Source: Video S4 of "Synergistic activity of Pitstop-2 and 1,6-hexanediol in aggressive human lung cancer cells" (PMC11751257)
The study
The authors expose human non-small cell lung cancer lines (A549 variants) to two compounds, 1,6-hexanediol (1,6-HD) and Pitstop-2, an inhibitor of clathrin-mediated endocytosis, alone or together, and examine cell viability and motility. They also test tolerability in C. elegans.

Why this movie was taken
It belongs to a set of four motility recordings (untreated, each compound alone, both together). A549_3R cells, a highly metastatic A549 variant, on a 2D collagen matrix were exposed for 30 min to 1% 1,6-HD plus 30 µM Pitstop-2; the compounds were then removed and the cells filmed at 37 °C for 10 h. Single greyscale panel of transmitted light, with no fluorescent marker. The methods state 600 s between images, but 121 frames over 10 h would imply about 5 min, so the interval is uncertain. No clock or scale bar is visible in the first and last frames.

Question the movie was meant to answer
What are the shape and movement of the cells over the hours after brief exposure to both compounds?

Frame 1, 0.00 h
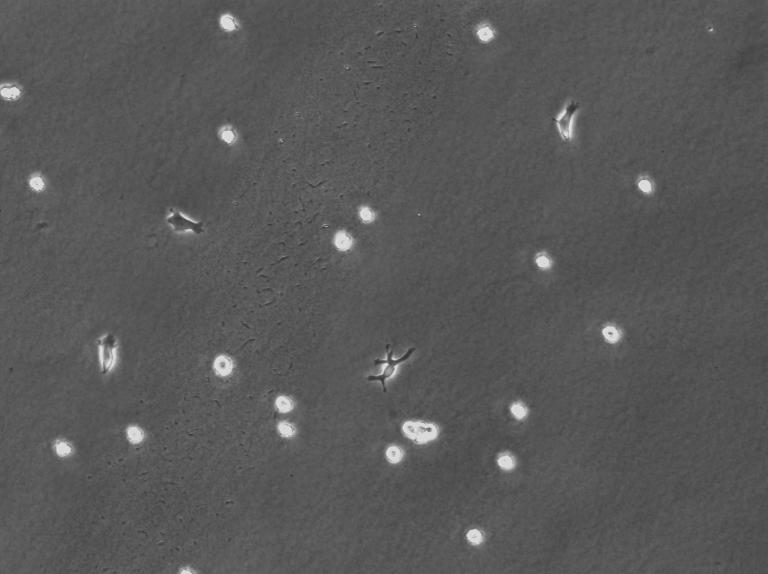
These are A549_3R lung cancer cells, scattered mostly as single cells on collagen. Such cells normally grip collagen through integrins, push out lamellipodia by actin polymerisation and pull the rear forward with myosin. Clathrin-mediated endocytosis helps by taking up integrins so that adhesions can be dismantled and rebuilt. Pitstop-2 is meant to block that uptake, though it also inhibits clathrin-independent uptake [PMC3448704] and binds Rac1, a driver of protrusion [PMC10354767]. 1,6-HD weakens hydrophobic contacts that hold many protein condensates together, including, in other work, those that help start endocytosis [PMC9064294] and cluster integrins [PMC8791637]; at 1% it also impairs kinases and phosphatases in vitro [PMC7948595]. With both compounds washed out, the movie asks whether shape and movement return.

At the start, most cells have little visible spread contact with the matrix: about twenty are compact and rounded, their thickness making them phase-bright, and a few sit in pairs or a small clump. Only four are clearly spread. Three are short and angular or spindle-shaped, while one has a small body with several thin, branching arms, probably because its cortex retracted while adhesions at the arm tips held. In the companion recordings presumed to be untreated and Pitstop-2 alone, most cells are already flat or elongated at their first frame, whereas with 1,6-HD alone most are compact like these. That favours 1,6-HD as the cause of the rounding, though one field per condition and unknown plating times leave slow attachment possible. A single frame cannot show movement or viability; respreading would argue that the rounded cells are alive.

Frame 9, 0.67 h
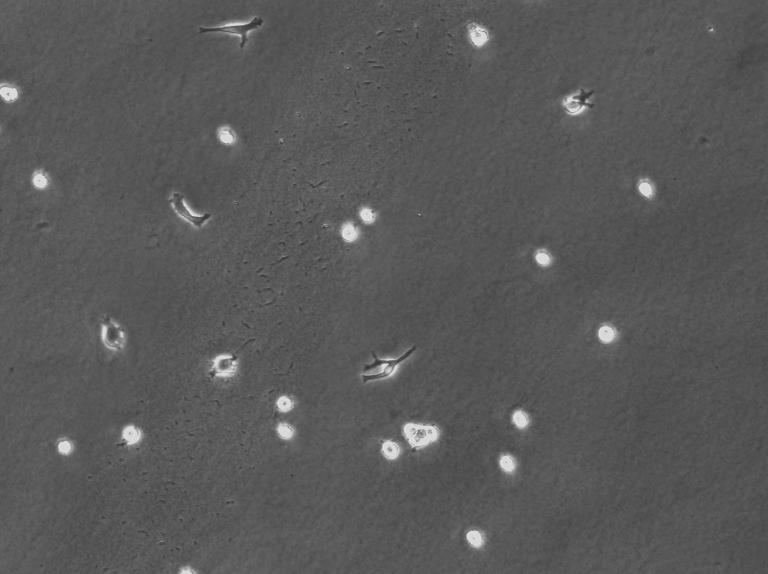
A minority of these cells are rebuilding grip on the collagen, and at different times. One compact cell began flattening within about 5 min, had arms by 0.25 h and is now a long, three-pointed spindle, so at least this cell was alive and could still polymerise actin and form adhesions. A second round cell has put out several short processes, another has just started, and the small clump has broadened. Most cells remain round.

The already spread cells are remodelling rather than simply spreading further. The branched cell has lost side arms and drawn out along one axis, so some of its adhesions can let go. Another pulled in its tail, bunched up toward its front and sent out short branched processes there; probably myosin contraction outpaced forward spreading.

This fits recovery after washout, but ordinary spreading after plating would look alike. It does not show that clathrin uptake has resumed, since adhesions can also release through contraction or proteolysis.

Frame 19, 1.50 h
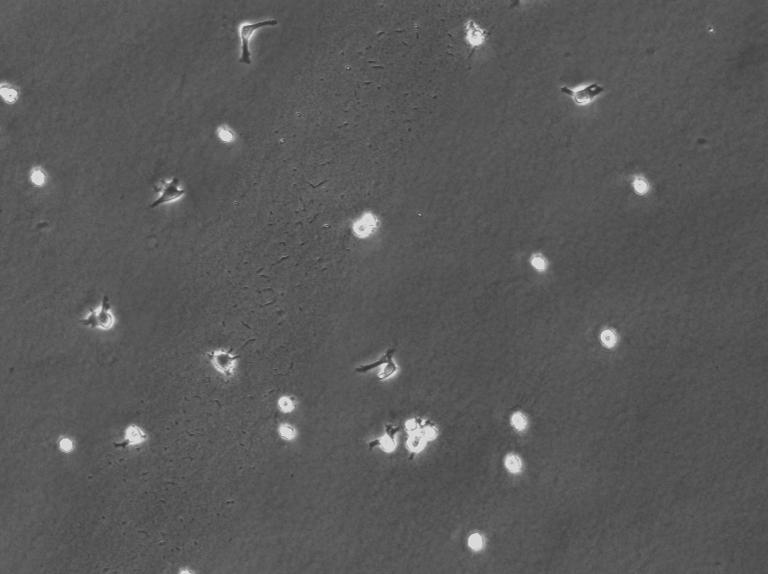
The attached cells are cycling between gripping, contracting and regripping, so adhesion turnover and actomyosin contraction are clearly working in them. The three-armed cell near the top edge dropped one arm between 1.08 and 1.25 h while another lengthened, turning its axis by roughly a right angle. The upper-left cell, stretched into a crescent at first, sprouted processes at one end, let go of its opposite end by 1.08 h, then spread again into an angular shape. Such arms probably compete, and the weaker adhesion gives way under tension. In the three-armed cell the dominant arm keeps changing, so its shape changes more than its position, whereas the upper-left cell and the cell near the left edge each moved their bodies a little over one round-cell diameter.

Recruitment continues: the round cell beside the clump began protruding by about 0.92 h, and another near the top edge now bristles with short processes. The clump has become lobed, with three cells distinguishable, probably as they contract.

Two round cells at the centre closed their gap and now touch. Fine protrusions or traction through the collagen might have drawn them together, but passive drift is possible. About a dozen single cells remain round and nearly stationary; their viability is still unknown.

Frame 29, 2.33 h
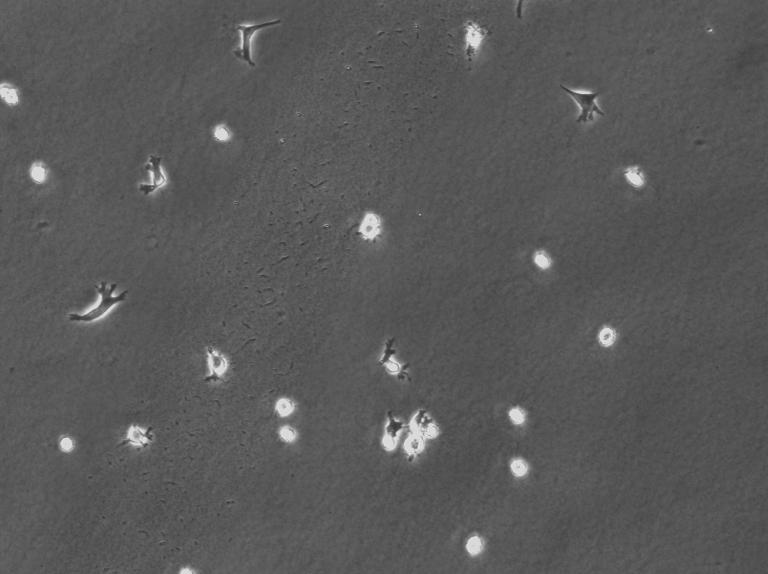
Adhesion strength now outweighs contraction in some attached cells, letting them flatten. The compact cell near the left edge drew out steadily into a long crescent with a fan of finger-like processes at one end, probably several actin-driven protrusions sharing a broad front. The cell near the upper right edge spread from about 1.9 h, losing its bright, rounded body and becoming thin and angular.

Others keep changing grip. The cell above the clump withdrew its long arm between 1.75 and 2.25 h, then extended branched processes along a different axis. The upper-left branched cell elongated and then swung around within the final 10 min or so. Such switching suggests that polarity is not yet stable, so most cells gain little ground; the upper-left cell still advanced about one cell diameter, so turning does not rule out net movement.

The two round cells that met at the centre now share one larger outline, which shows short marginal spikes, so at least one of them is gripping. The clump's members stand apart more clearly, suggesting looser packing. About a dozen cells remain round, so recovery, or simply first attachment, stays strikingly uneven.

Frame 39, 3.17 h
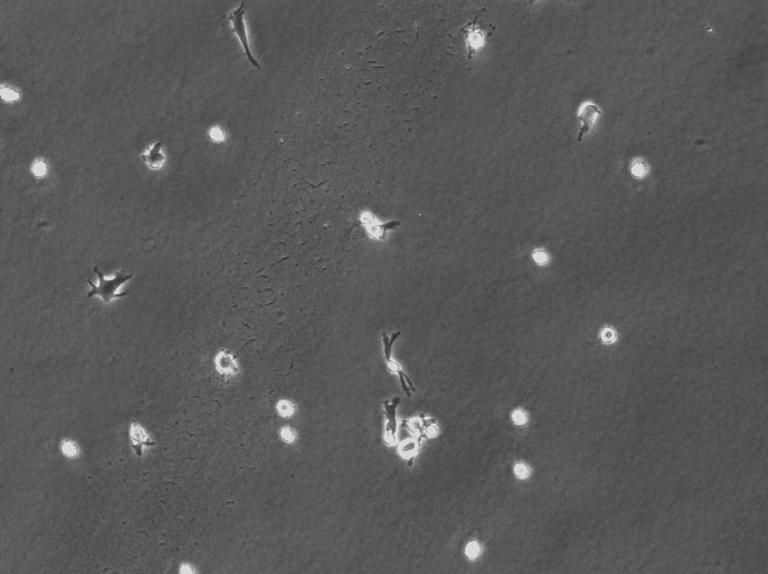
Contraction is now winning in several attached cells, so the flattening seen earlier was not a one-way recovery. The fan-bearing cell near the left edge kept its finger-like processes planted while its long tail thinned, then let go between 2.75 and 2.92 h. The cell recoiled into a many-armed star. That abrupt loss suggests rear adhesions failed under myosin tension, and its body advanced about one cell diameter.

The upper-left branched cell and the small-armed cell between the left edge and the clump pulled in their arms and were nearly round by about 3.0 h. Attached cells can therefore round up again hours after washout, and roundness alone does not mark a dead or never-attached cell. The upper-right cell lost its long arm and thickened into a hooked shape.

Others polarised: the top-edge cell dropped its side arm and straightened into a spindle, while the cell above the clump stretched at both ends, probably an unproductive tug-of-war. The central body shows two lobes and a side process; the lobes are best read as the two round cells that met there earlier, one of which now protrudes, so no division is needed to explain them. About a dozen cells remain round.

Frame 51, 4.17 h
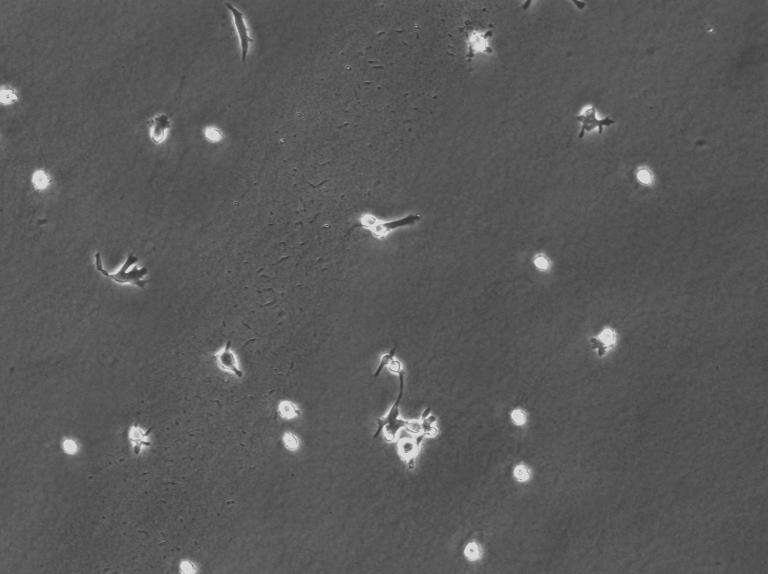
Rounding up in these cells is proving reversible. The cell between the left edge and the clump, nearly round at 3.17 h, rebuilt three arms by about 3.5 h and held that triangle until 3.83 h. It then lost one arm and became a two-pointed spindle, so it kept working adhesion and actin machinery while round.

Polarity yields net movement in two cells. The upper-left cell, also round earlier, pushed a small front toward the top edge and carried its body about one cell diameter. The star near the left edge dropped its other arms and gathered its body into a finger-fringed front, also advancing about one diameter and leaving one thin trailing arm. Its tip still appears anchored, so the rear lags. Both cells now lie about four to five diameters from where they began, far more than their neighbours.

Recruitment continues late: the ring-like round cell on the right put out a first small foot around 3.5 h and now has several processes. The cell above the clump met a process from the clump by about 3.67 h, then shortened its far arms. A thin strand still links them, either adhesion between the cells or overlap. Around ten single cells remain round.

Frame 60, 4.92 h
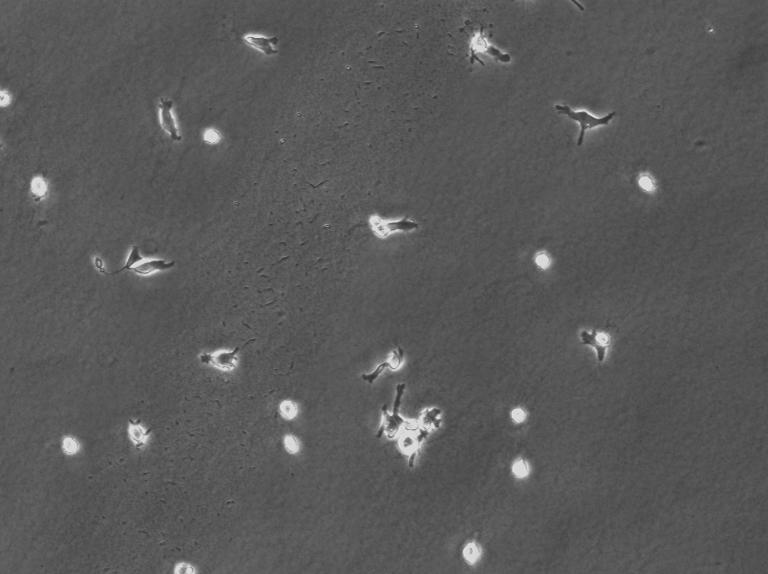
Several of these cells can now complete parts of a migration step, though rear release is still the limiting one for some. The top-edge spindle broadened at its lower end, then pulled in its upper end, mostly after 4.67 h, so its body advanced behind a held front. The cell near the left edge failed to do this: its trailing arm thinned to a thread with a swollen, still-anchored tip, while its front split into two diverging arms. Probably cytoplasm drained from the arm while adhesions at the tip held; the tip may eventually tear off.

Polarity remains changeable. The cell between the left edge and the clump rounded up by 4.33 h, then protruded along a new axis, while the upper-left cell swung through a triangle into a spindle.

The strand to the clump was gone by 4.33 h, so that link was brief. The cell above then extended away, perhaps by contact repulsion. The bristling cell sent out a stout process and the upper-right cell flattened into three arms, but about ten single cells stay round.

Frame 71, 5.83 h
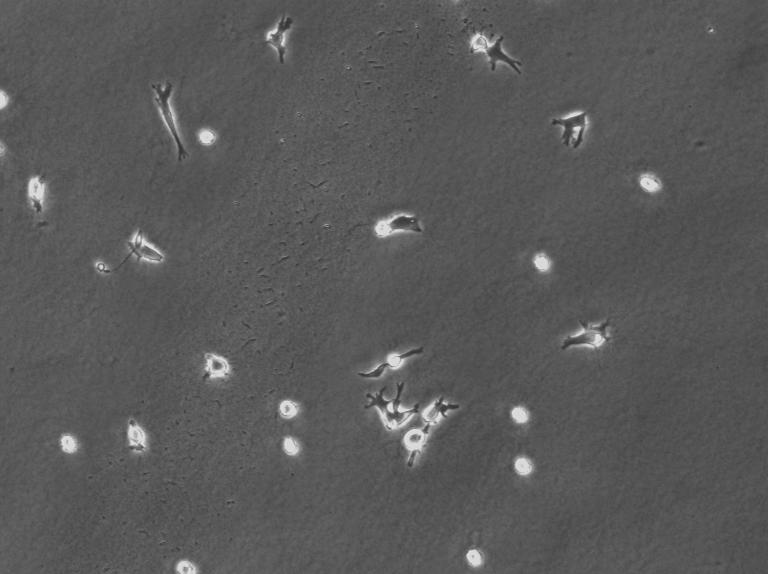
Adhesions are now holding long enough for some cells to stretch, but tension still undoes others within minutes. The spindle beside the upper-left round cell roughly doubled its length, mostly by 5.50 h, with a forked end and a tapered end both gripping. It therefore stretched more than it travelled. The cell between the left edge and the clump extended processes at both ends by 5.33 h, then drew them in and was nearly round by 5.83 h, probably because both grips yielded to myosin contraction.

The cell near the left edge is still tethered: its thread and swollen tip persist, while its front has shortened back toward them, so failed rear release may be costing it ground.

The clump is loosening as its left member, probably two overlapping cells, fans out several arms, though slender contacts remain. The bristling cell drew a long process that broadened into a flat, many-armed part beside its round body; this could be one cell still thick at the rear or two cells. At the centre the two lobes rounded together into a single bright body behind a flat plate by about 5.7 h. A round cell near the left edge sent out a first process at about 5.0-5.3 h, but about ten still have not spread.

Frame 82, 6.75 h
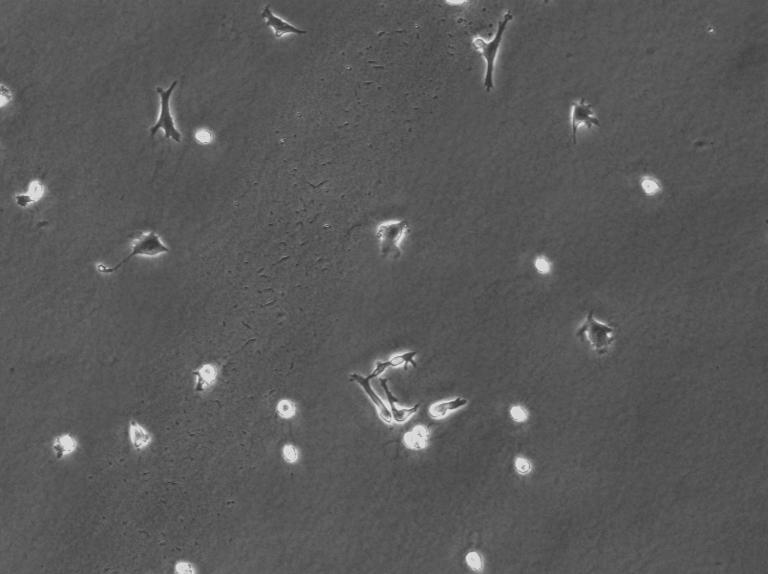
Contact between these cells can last longer than the earlier note implied. The clump's left member drew its several arms into a long process that met the cell above it by about 6.17 h, and they still touch, which weakens the case for contact repulsion. Overlap could look the same. The right member has pulled free, while the lower one lost its tail and became a bright, lobed body by 6.58 h; contraction, blebbing or division could each explain that.

Rear release is abrupt where it succeeds. The spindle on the right kept a long tail until 6.50 h, lost it by 6.58 h and gathered behind its front, probably through myosin tension. The cell near the left edge stays tethered even though its body has flattened. The bristling cell's flat part stretched into a two-ended spindle, carrying a shrinking round body on its flank.

The pair of cells that met at the centre now shows only one spreading outline, with small bright vesicles or blebs along one side from about 6.4 h. Overlap, fusion, engulfment or the breakdown of one partner would each look like this, and transmitted light cannot separate them. The round cell at lower left began protruding around 6.33 h, so recruitment continues, but about nine cells remain round.

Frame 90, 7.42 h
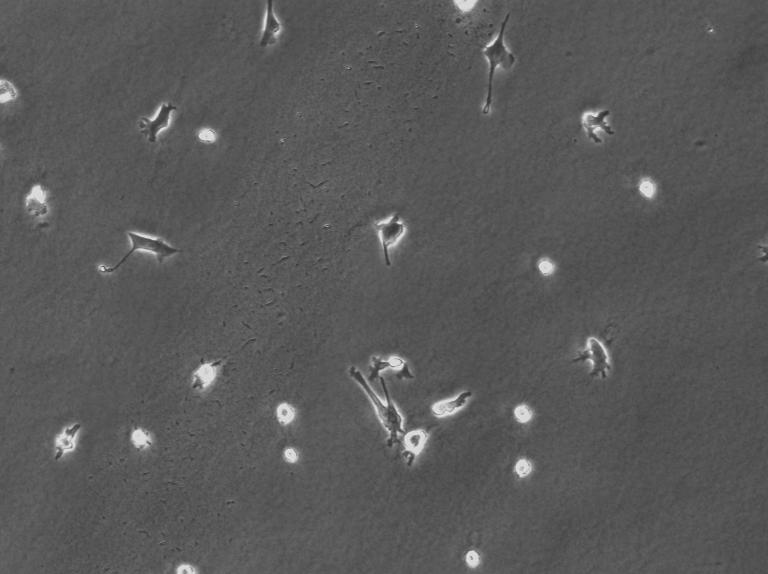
The attached cells can now reset their polarity within about half an hour, but most still convert force into shape change rather than travel. The spindle near the top edge shortened by 7.00 h, then re-extended at roughly a right angle until it crossed the field's edge. The central cell gripped as a three-armed triangle by 7.00 h, then drew its body up and left a thin tail by 7.42 h, probably because myosin tension overcame two of its grips. The right-hand cell contracted to a smooth edge on one side with short processes opposite, which may be a new front-rear axis.

The former bristling cell finished spreading: the round body on its flank drained into the spindle by about 7.25 h, so it was probably one cell with a late-flattening rear, and a broad thin front now pushes out from its other flank. The tethered cell still cannot release its swollen tip, though its body stretched onward.

The cell above the clump shortened and lost the left member's long process by 7.00 h; a second process still reaches close. The clump's lobed lower cell became one ring-like body with a small foot by 7.33 h, which makes division less likely. One lower-left cell rounded up as its neighbour extended at both ends. About eight or nine cells remain round.

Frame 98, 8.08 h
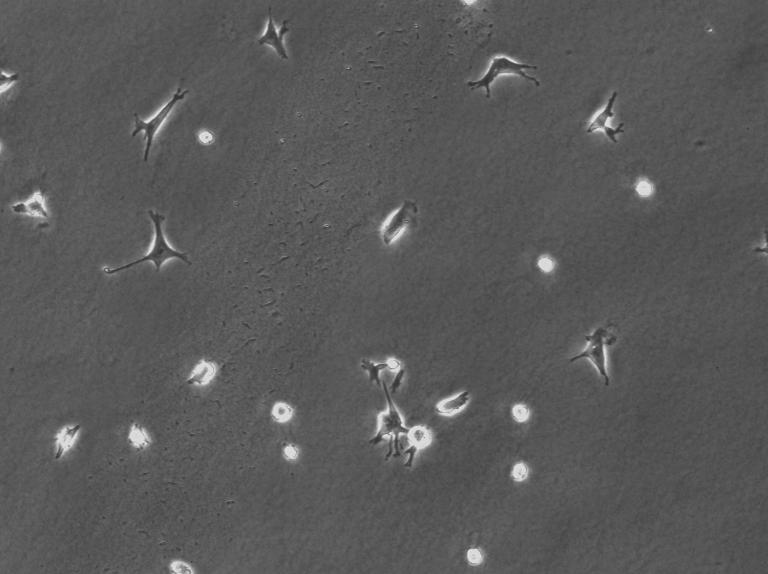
The attached cells are mostly shifting toward spreading, and one completes a small migration step. The central cell released its thin tail between 7.50 and 7.67 h, then pushed a broad, thin front from the opposite end, probably a lamellipodium freed to advance once rear tension dropped; its body shifted less than half a cell diameter. The right-hand cell's short processes gave way to three firm arms by about 7.75 h, one ending in a ruffled front. The upper-left cell lengthened into a spindle.

Elsewhere, polarity still turns: the former bristling cell, a spindle near the top edge, lost its upper arm by about 7.58 h, grew sideways from its broad flank and became an arched cell. The tethered cell spread into a star and extended a new arm, yet its tip still holds, so new protrusion alone does not free the rear.

The clump's left member withdrew its outer long arm, mostly after 7.83 h, while gripping below. The lower cell rounded into a bright disc, which reopens the possibility of mitotic rounding, though it keeps a forked foot and contraction would look similar. About eight cells remain round.

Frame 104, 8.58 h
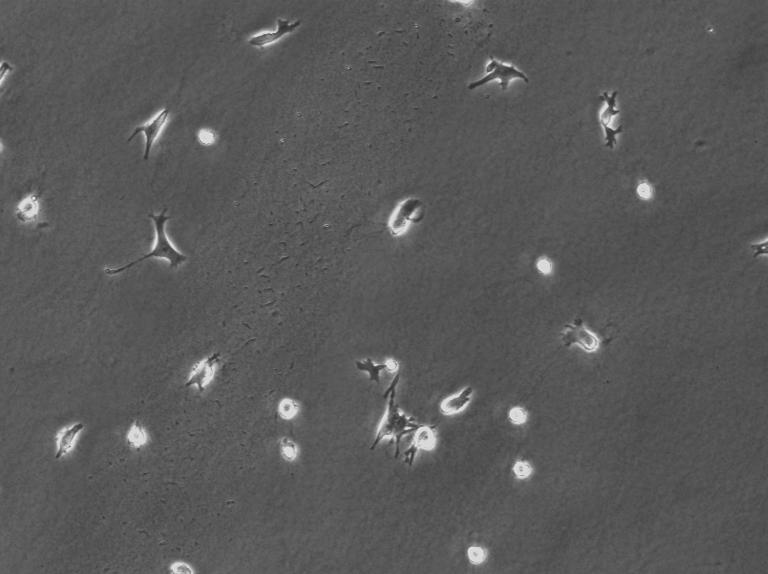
Rear release is now turning tension into polarity in the right-hand cell. It lost its two trailing arms by 8.25 h and drew its body into a smooth, rounded rear behind a ruffled fan. That fan then swung round toward the central cell by 8.58 h, so the cell kept one clear front but changed heading, shifting its body by less than one diameter. Myosin at the rear and actin-driven ruffling at the front would explain this. Faint strands remain on the collagen behind its rear, perhaps retraction fibres.

The central cell's broad front did not last: from about 8.42 h it narrowed to a curled lobe while the body thickened. The upper-left spindle shortened, the late-spreading far-left cell nearly rounded up, and the top-edge cell turned into a spindle along a new axis. The tethered cell's swollen tip still holds.

The clump's left member withdrew its long process by 8.42 h, then by 8.58 h again reached the cell above, so contact is intermittent. The lower cell stayed bright and undivided, leaving mitosis unsupported. About eight cells remain round.

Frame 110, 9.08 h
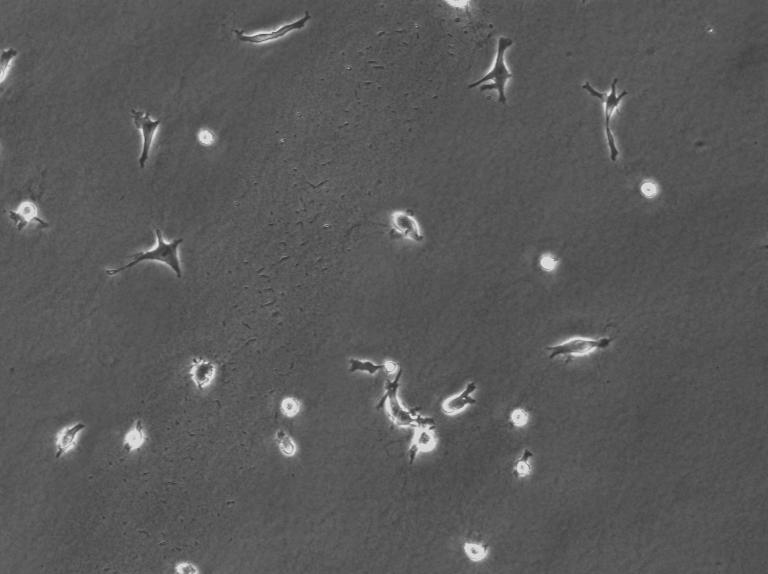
Single-front polarity in these cells remains short-lived. The right-hand cell's fan narrowed from about 8.75 h. By 9.00-9.08 h the cell had flattened into a spindle gripping at both ends, so the clear rear seen at 8.58 h did not last; probably a new protrusion matured at the former rear. The upper-right cell re-extended mostly after 8.83 h into a long body with a forked upper end, and the top-edge cell drew out into a long spindle. The former bristling cell grew a new arm upward, turning its axis again.

The clump's left member withdrew its lower arms by 8.75 h and now has a smooth, curved edge between the cell above and the lower cell. That shape suggests cortical tension strung between adhesions at its two ends. Its contact with the cell above lasted throughout.

The cell between the left edge and the clump rounded into a spiky ring, while the tethered cell shortened its upper arm with its tip still held. Two more round cells, one at lower right and the lower member of the pair left of the clump, began extending processes by about 8.7-9.0 h, so recruitment continues even at 9 h. About six or seven cells remain round.

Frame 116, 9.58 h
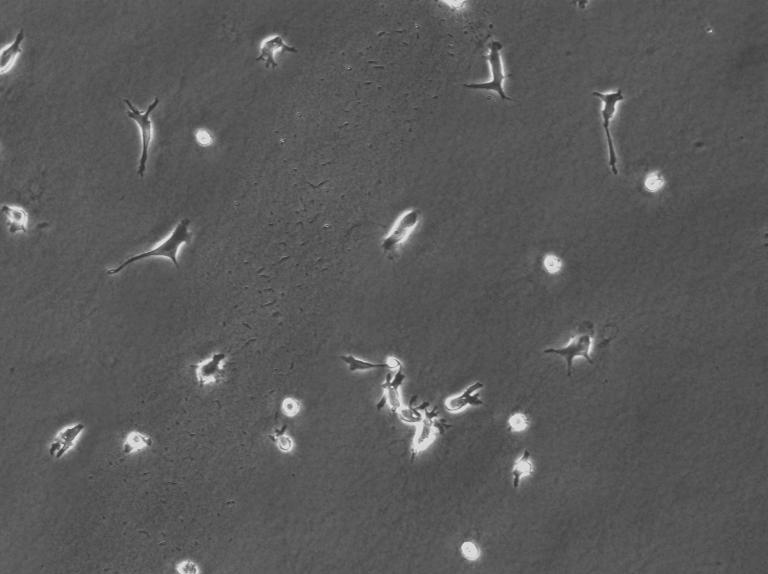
These attached cells are still trading one grip for another. The right-hand cell added a side arm by about 9.25 h, swelled out a broad lobe on the opposite side by 9.50 h, then lost its far arm by 9.58 h, so the new lobe may now lead. The faint strands exposed where that arm had gripped were already on the collagen at 8.5 h, so the cell reached back over its own earlier track.

Contraction dominates elsewhere: the top-edge spindle shortened from about 9.25 h into a compact, many-legged arch by 9.50 h. The tethered cell pulled in its upper arm and became a long triangle, yet its tail tip still holds. The far-left cell shifted its body away from one former foot, a small step.

The upper-left cell did the reverse, lengthening between a forked end and a tapered end, and the central cell uncurled into a rod with protrusions at both ends. The clump's left member resolved into two bodies by about 9.4 h, most simply two cells that had overlapped, since neither rounded up and divided. The clump's lower cell lengthened and sprouted branched processes without dividing, so contraction explains its earlier rounding better than mitosis. The late-recruited lower-right cell now protrudes at both ends; about six cells remain round.

